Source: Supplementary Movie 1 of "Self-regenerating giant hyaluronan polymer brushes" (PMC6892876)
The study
The authors fix bacterial membrane fragments rich in the enzyme hyaluronan synthase onto glass. The enzyme makes long chains of the sugar polymer hyaluronan, forming a thick layer (a polymer brush) on the surface. They characterise the layer and test how mammalian cells and bacteria interact with it.

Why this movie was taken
It is part of the tests with mammalian cells. Mouse embryonic fibroblasts (vinculin-null cells re-expressing eGFP-vinculin, according to the methods) were seeded in culture medium on a flat brush that had been grown for 8 h and then chemically crosslinked to the underlying surface. The movie is a single panel of transmitted light (DIC, ×40 oil objective); no fluorescence is shown and the brush itself is not labelled. The clock printed at top left runs from 0:00:02 to 12:00:03 (h:min:s), 73 frames, so about 10 min apart. Scale bar 50 µm.

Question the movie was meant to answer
How do fibroblasts placed on top of the hyaluronan brush behave over 12 h, and does their shape, focus or number change?

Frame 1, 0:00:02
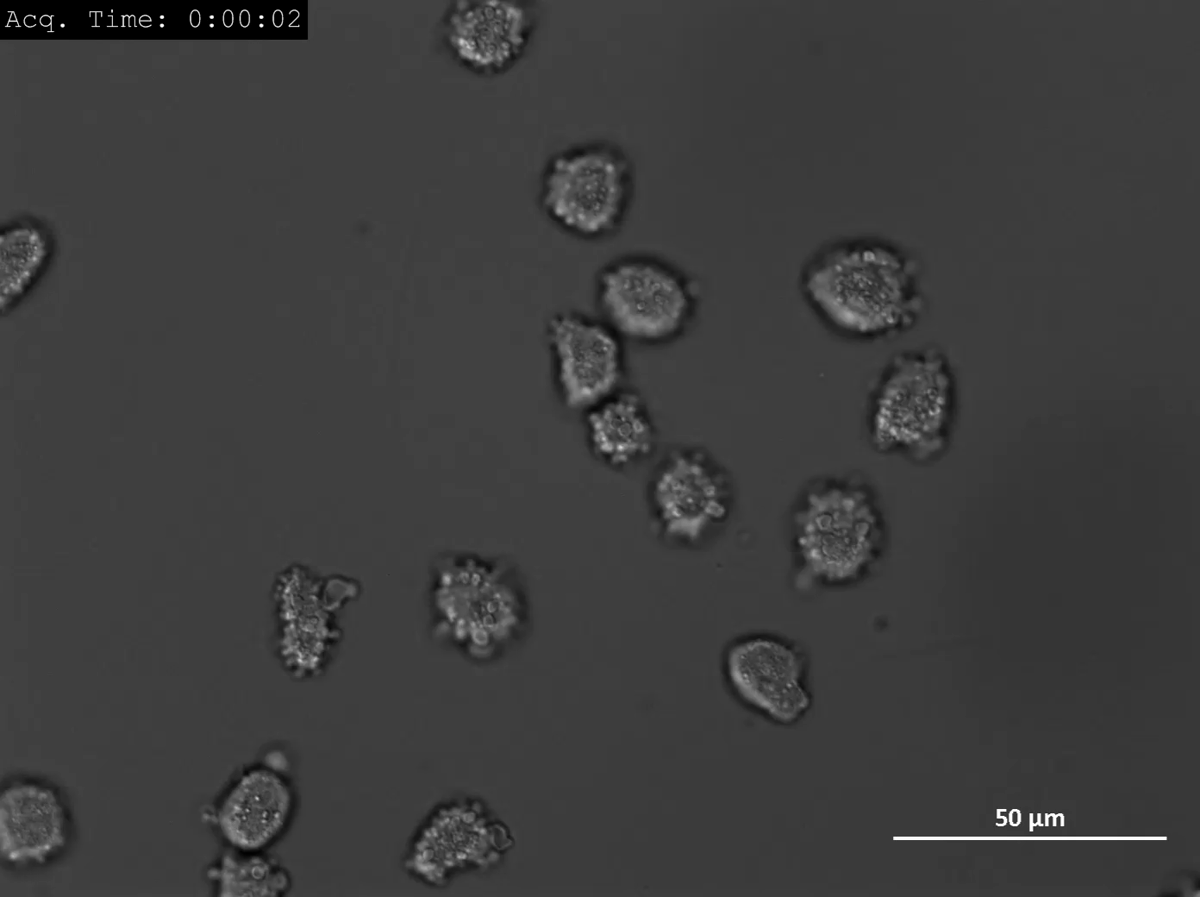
These mouse fibroblasts have been seeded on a layer of hyaluronan, a hydrated, negatively charged sugar polymer grown by synthase in membrane fragments beneath it and crosslinked to that base. On ordinary serum-coated glass, fibroblasts bind adsorbed matrix proteins such as fibronectin through integrins. Vinculin, restored in these cells, couples those adhesions to actin, and lamellipodia usually flatten the cell within an hour or so. Hyaluronan carries no integrin sites; cells can hold it weakly through receptors such as CD44, while a thick layer of it acts as an antiadhesive barrier [PMC8042168]. The experiment therefore asks whether fibroblasts rest on the brush, spread on it or work through it.

At the start, about seventeen cells, singly or in short chains, are compact, mostly 12–20 µm across, and none has a broad lamella. Many bristle with small rounded blebs, where actomyosin pressure probably pushes membrane off the cortex, as is common in freshly detached cells; a few are smoother, and some are oval or angular. Blebbing alone does not show that they are dying. Their rims are soft while some internal granules are sharp, so the focal plane misses their widest point; a round cell can look like this wherever it rests, so its height above the invisible brush is not known. Being round this early is also expected on any surface and cannot yet be credited to the brush.

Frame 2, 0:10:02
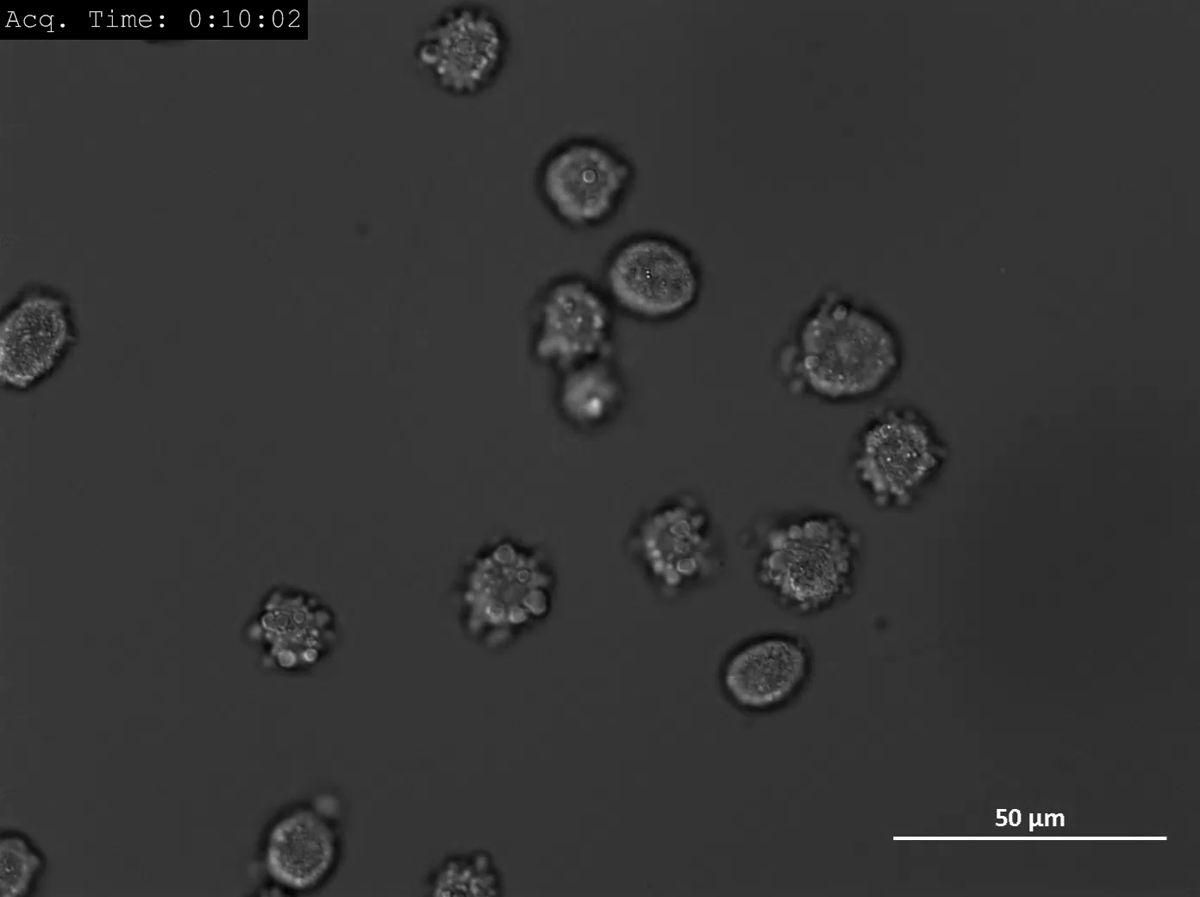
The fibroblasts are not gaining a hold. Over ten minutes most shift by several micrometres, some by 10 µm or more, without a lamellipodium. Their directions differ from cell to cell, so this is not stage drift. Passive rolling or drifting in gentle medium currents on a weakly gripping surface is the likeliest reading, although bleb-driven movement cannot be excluded. In the central chain, two cells move together while the third moves the opposite way, opening a wide gap. The smaller of the pair also blurs, so it has probably risen or tilted out of the focal plane.

Their shapes are becoming rounder: the elongated cell compacts and the notched one becomes a smooth oval. Several cells carry larger blebs, while others have smooth outlines, so the cortex is still active in many of them. Weak adhesion fits a repellent brush, but ten minutes is too early to separate that from normal delay before spreading.

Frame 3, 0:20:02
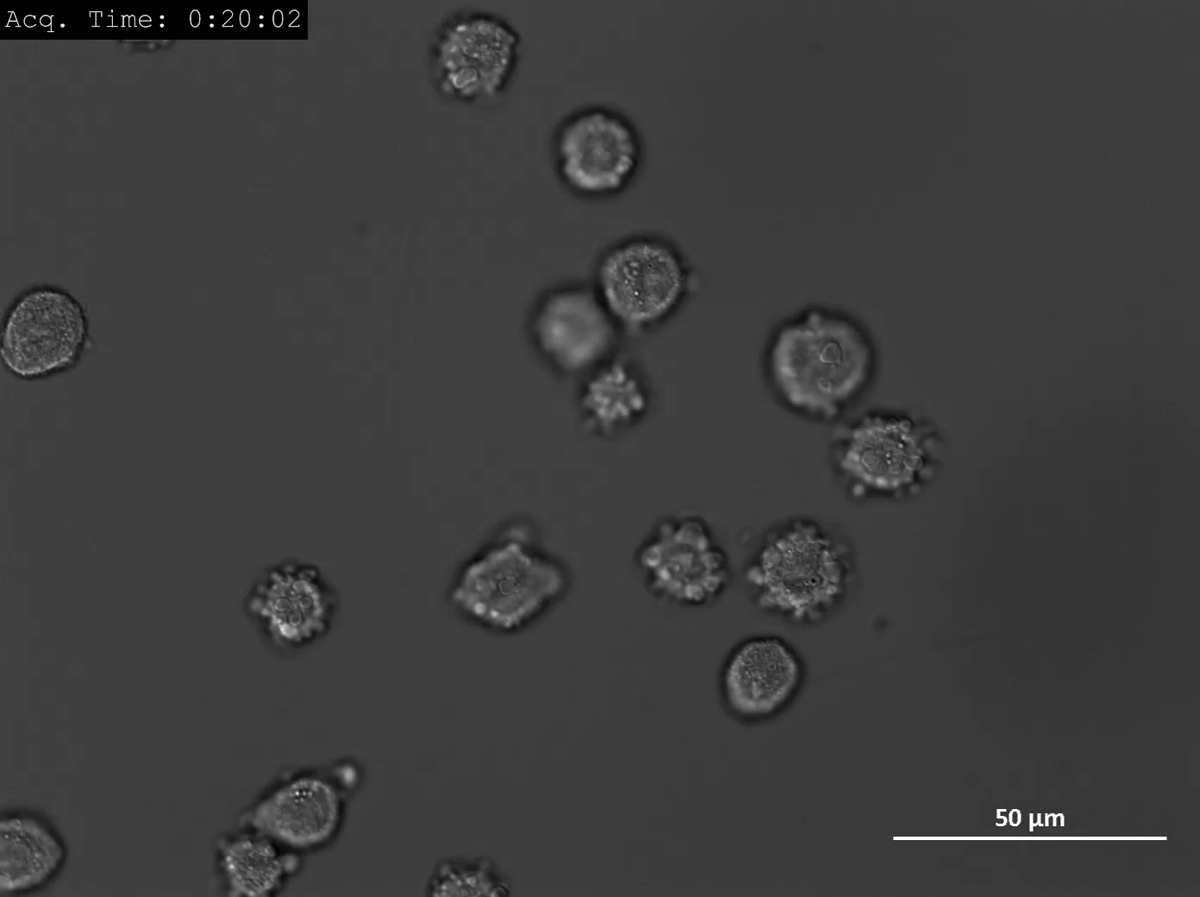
The fibroblasts still have no firm hold on the surface, and their cortex is remodelling faster than they spread. In the central trio, the small cell that had blurred is sharp again and studded with blebs, while the neighbour touching it has gone smooth and out of focus. Loosely joined cells probably roll or tip over one another, exchanging height above the brush; fixed cells on a shared plane would not swap focus like this. Most other cells shift by only a few micrometres.

One cell that carried large blebs has lost most of them and become angular, and a cell near the lower edge now tapers, with a bleb at its tip. Such quick loss of blebs suggests that actin and myosin are rebuilding the cortex and pulling membrane back, as living cells do. The angular corners could mark a first local attachment, but neither cell has a lamella, so cortical contraction explains them as well.

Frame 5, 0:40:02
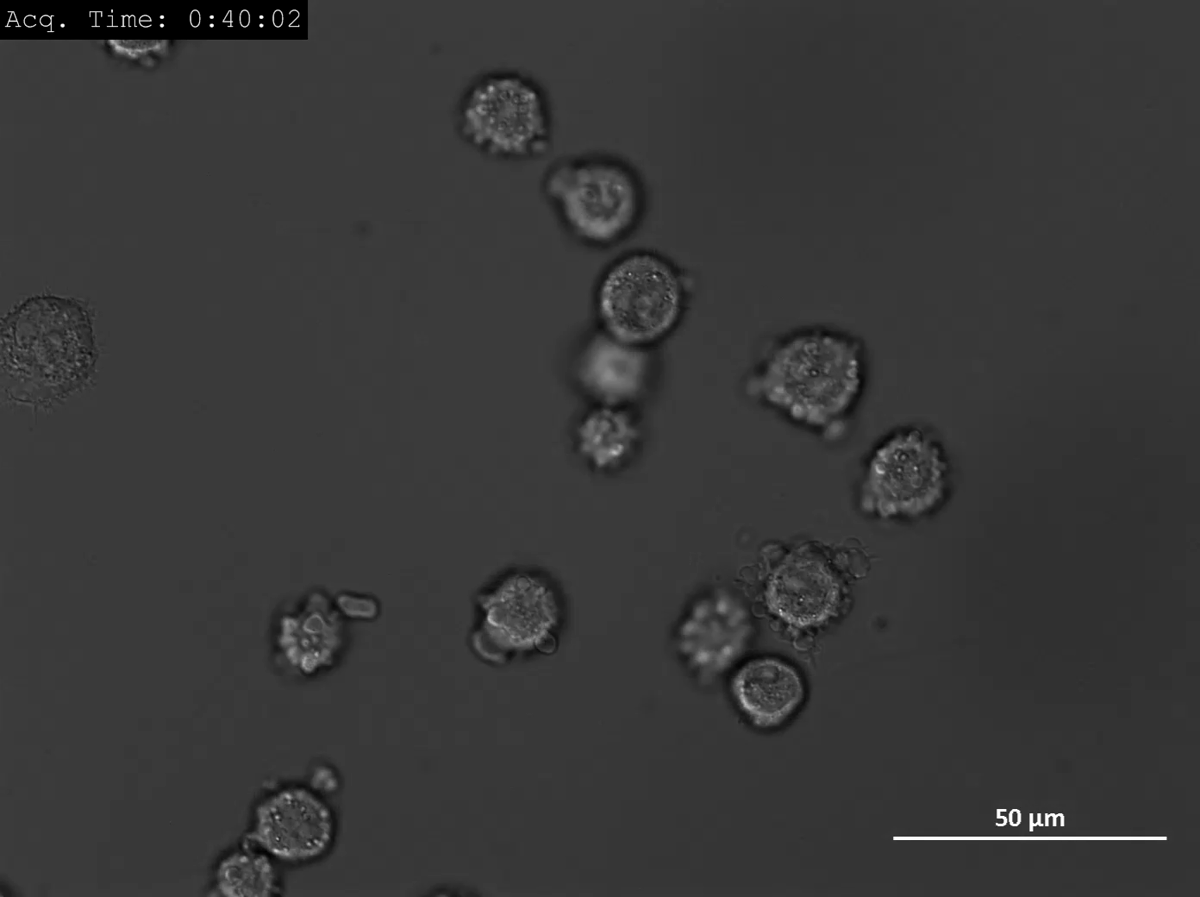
Most fibroblasts remain unspread, but the cell at the left edge has begun to behave differently. It stays nearly in place, widens slightly, loses its dark rim and gains a fine, ragged fringe. This could be local attachment and flattening with thin protrusions; alternatively, a leaky membrane could have let its contents dilute, which also lowers contrast. Renewed protrusion or movement would favour spreading.

Elsewhere the cells still slide and gather. The two uppermost cells travel about 9–12 µm toward the central trio, which has swung into a line. Below them, one blebbing cell moves about 14 µm against its neighbours and blurs, so it is probably being lifted off the focal plane.

The angular and tapered cells have rounded again, which weakens the suggestion that corners marked first attachments. One cell in the lower cluster now carries pale, balloon-like blebs, probably from a detaching or weakened cortex, while another extends a sausage-shaped one. The cell at the lower left corner has left the field, so its absence is not evidence of death.

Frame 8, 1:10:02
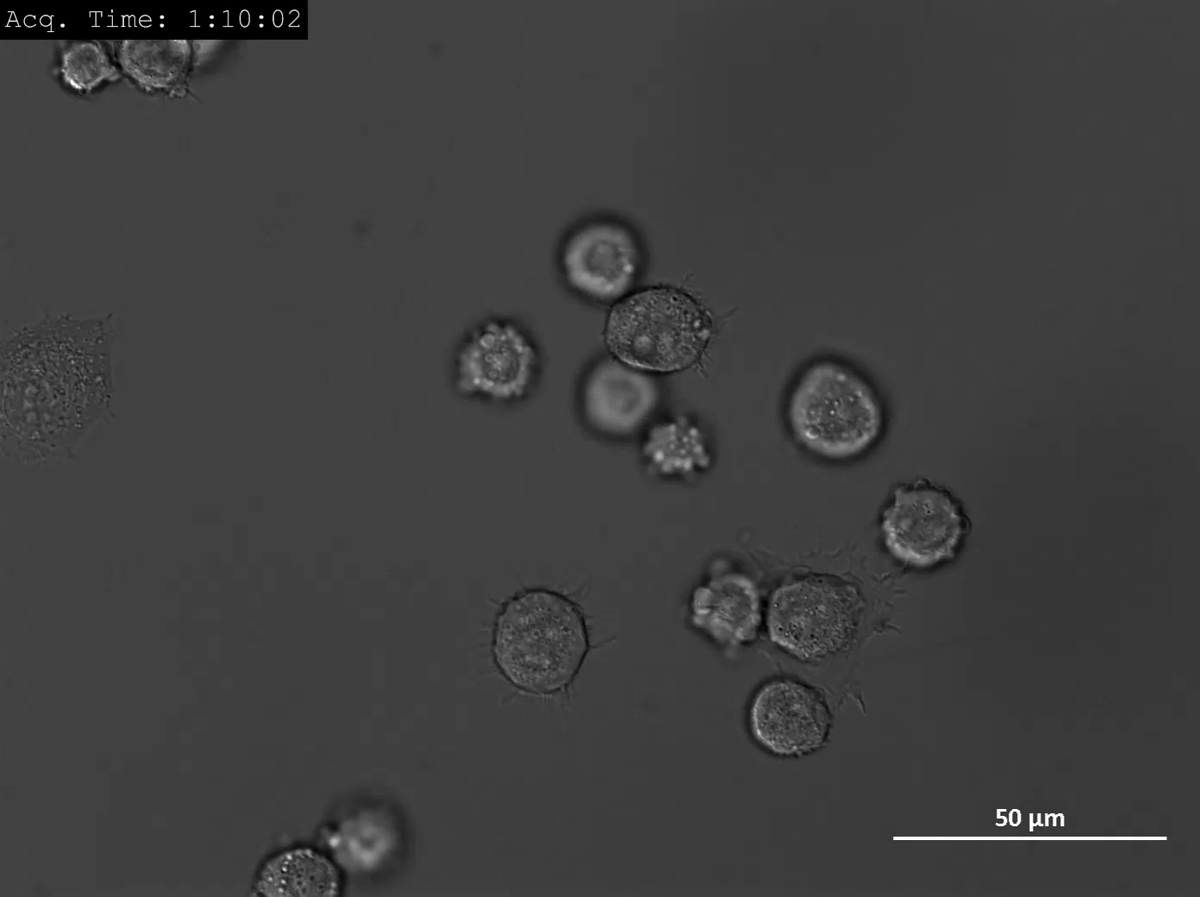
Several fibroblasts have now gained a hold and begun to spread. The left-edge cell keeps flattening and grows angular corners with fine spikes, which favours spreading over the leaky-membrane alternative. In the lower cluster, the cell with balloon-like blebs has replaced most of them with a thin, branching skirt reaching roughly 7–10 µm from its body, so those blebs were no sign of lasting cortical failure. The cell left of that cluster sheds its last large bleb within ten minutes, widens and radiates filopodium-like spikes; the top cell of the former trio does the same on its free side. Actin assembly probably takes over from pressure-driven blebbing as receptors engage, but whether they bind hyaluronan, serum proteins or the base beneath is not visible.

The unspread cells remain mobile. Two blebbing cells travel about 40 µm in the same downward direction while the spreading ones barely shift, which supports passive drift. One of them ends blurred against a neighbour, probably raised off the surface.

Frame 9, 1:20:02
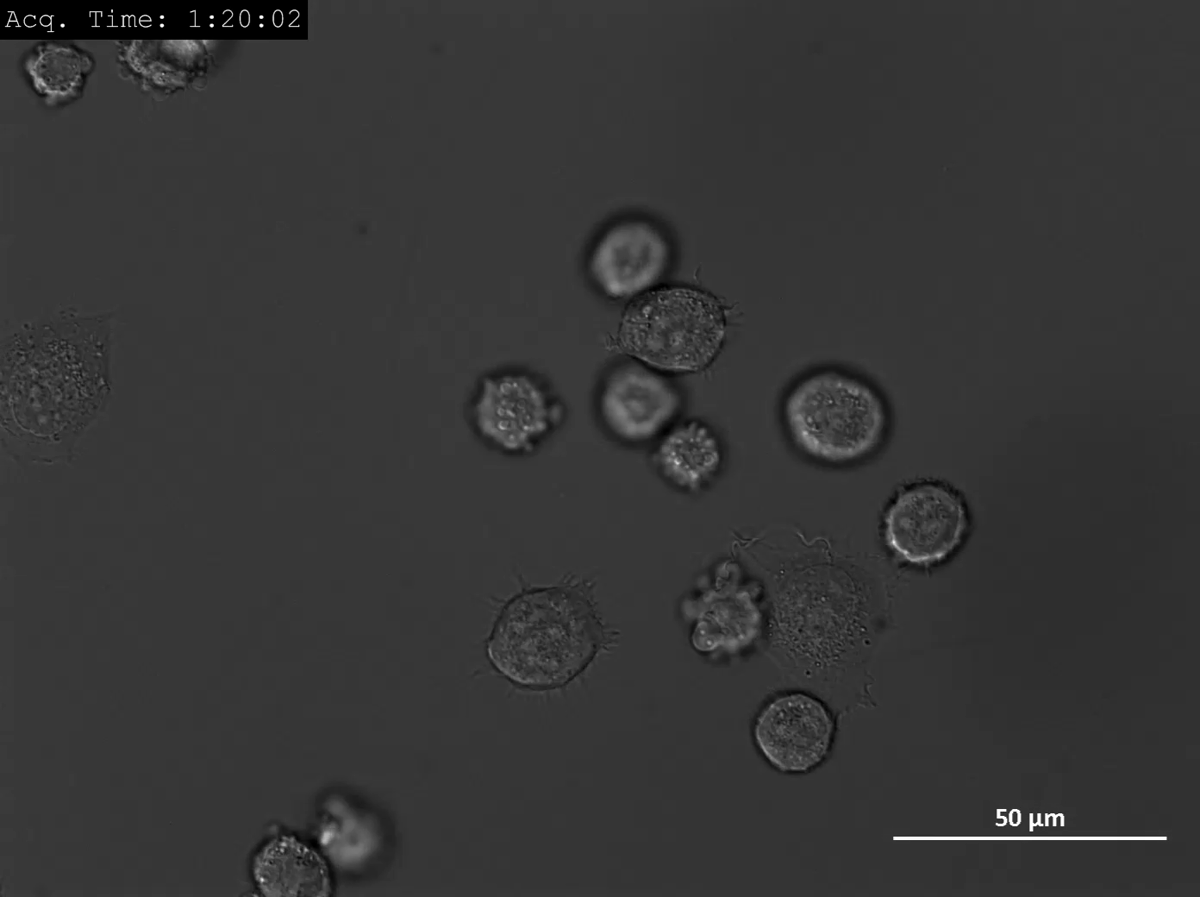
The lower-cluster fibroblast moves from probing the surface to flattening over it. Within ten minutes its branching skirt becomes a more continuous, very thin lamella spanning roughly 30 µm, its thick rim disappears and its granules spread out. Wavy folds at its upper edge look like ruffles, probably where branched actin pushes the membrane forward faster than adhesions can pin it. Losing contrast while building such an edge means thinning by a living cell, not leakage, and the left-edge cell, now flat enough to hint at a nuclear outline, fits the same reading.

The cell left of the cluster and the top cell of the former trio lag behind: both widen slightly and grow spikes along more of their margins, without a broad lamella. The spreader's immediate neighbour instead swells larger blebs, so readiness to spread differs between cells, although very local differences in the brush remain possible. Unspread cells still slide, one blebbing cell by about 10 µm.

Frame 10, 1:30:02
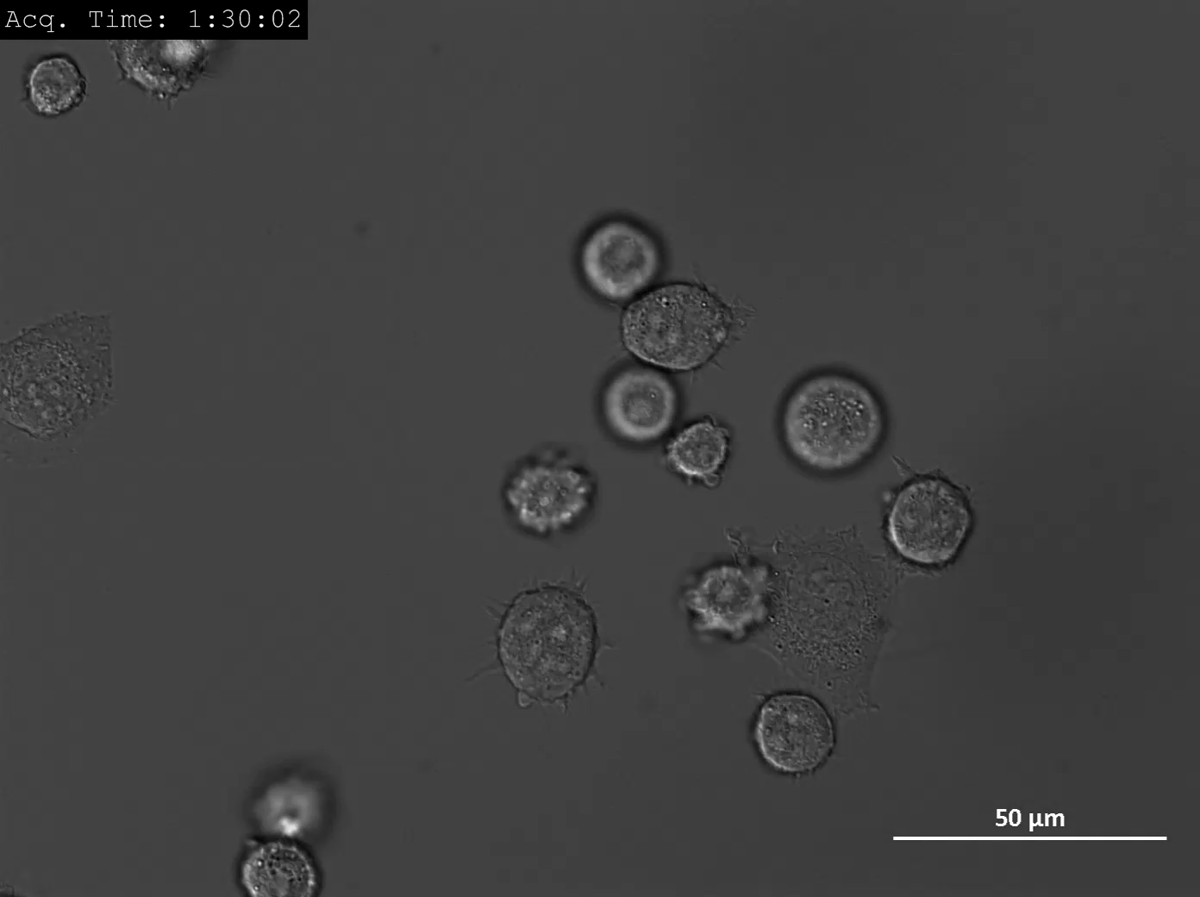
Getting a hold proves reversible in one fibroblast and firmer in another. The cell left of the lower cluster loses the thin edge on its upper right and narrows from about 21 to 17 µm while lengthening at right angles. It keeps its spikes, one reaching several micrometres to the left, and forms a small bleb below. Its filopodia are probably touching the surface without enough lasting grip to resist cortical contraction, so its earlier widening was not steady spreading.

The flattened cluster cell instead replaces its wavy folds with a jagged edge and pointed corners, and its nucleus shows faintly, as expected if adhesions now pin the lamella under tension. Its right-hand neighbour grows spikes and widens slightly, perhaps the next to engage.

Cortical blebbing subsides in three unspread cells, including the large-blebbed neighbour, so those blebs were reversible. Weak attachment persists elsewhere: one blebbing cell travels about 16 µm, and a raised cell near the lower edge shifts about 12 µm around its partner.

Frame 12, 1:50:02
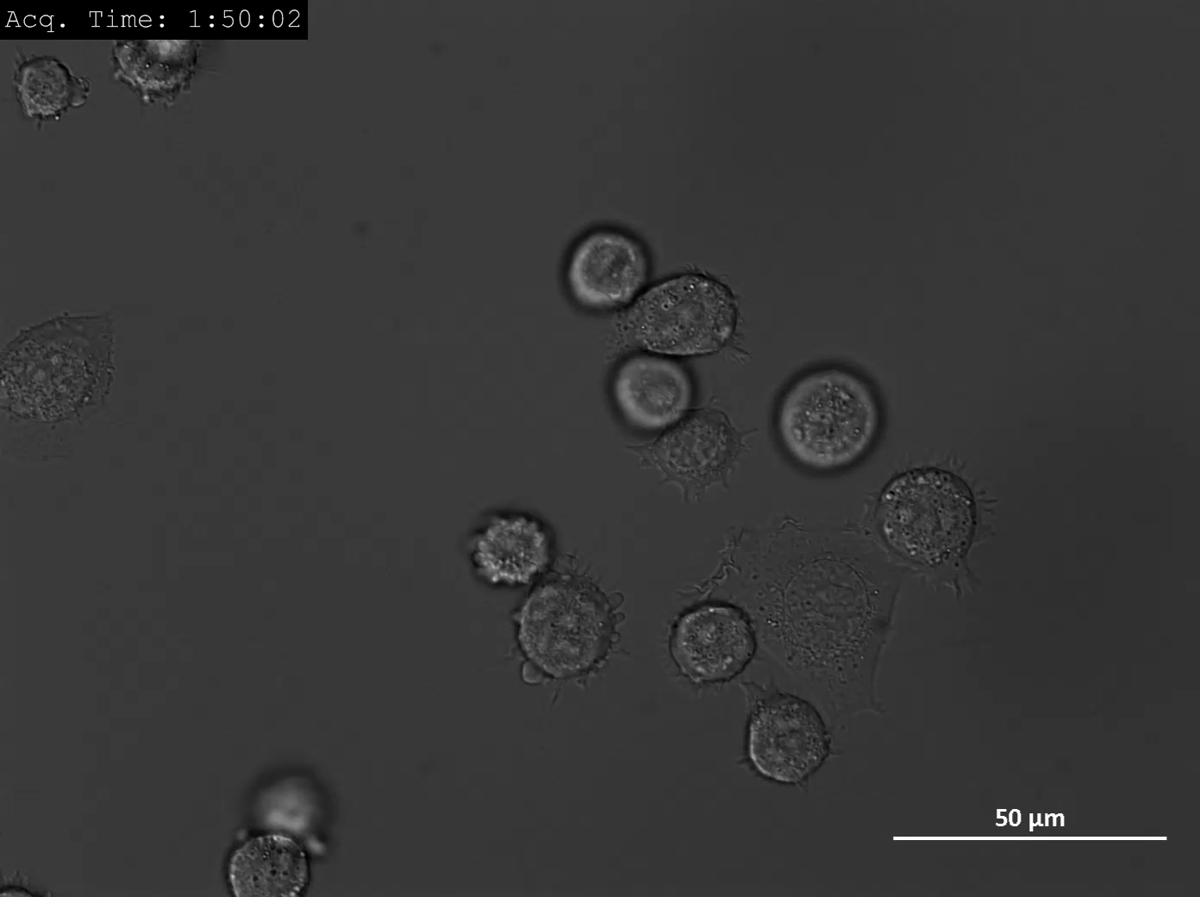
The small blebbing fibroblast in the central chain now begins to spread, the quickest change of this interval. It rounds up and shortens its blebs first, then within ten minutes thins and radiates tapered spikes to about 23 µm tip to tip. That order fits actin-driven protrusion taking over from blebbing, and shows that a late start was not an inability to attach. The right-hand neighbour of the flattened cell also engages, with spikes around most of its edge and a thin skirt.

The flattened cell extends further up and left, where ruffles return, while its right margin becomes smooth and concave between corners, as expected if actomyosin pulls between anchored points. The top cell of the former trio now grows a fringe on its opposite side, so its protrusion is still exploratory.

The cell left of the cluster widens briefly, then regains blebs, still without a stable hold. A blebbing cell drifts about 12 µm into contact with it.

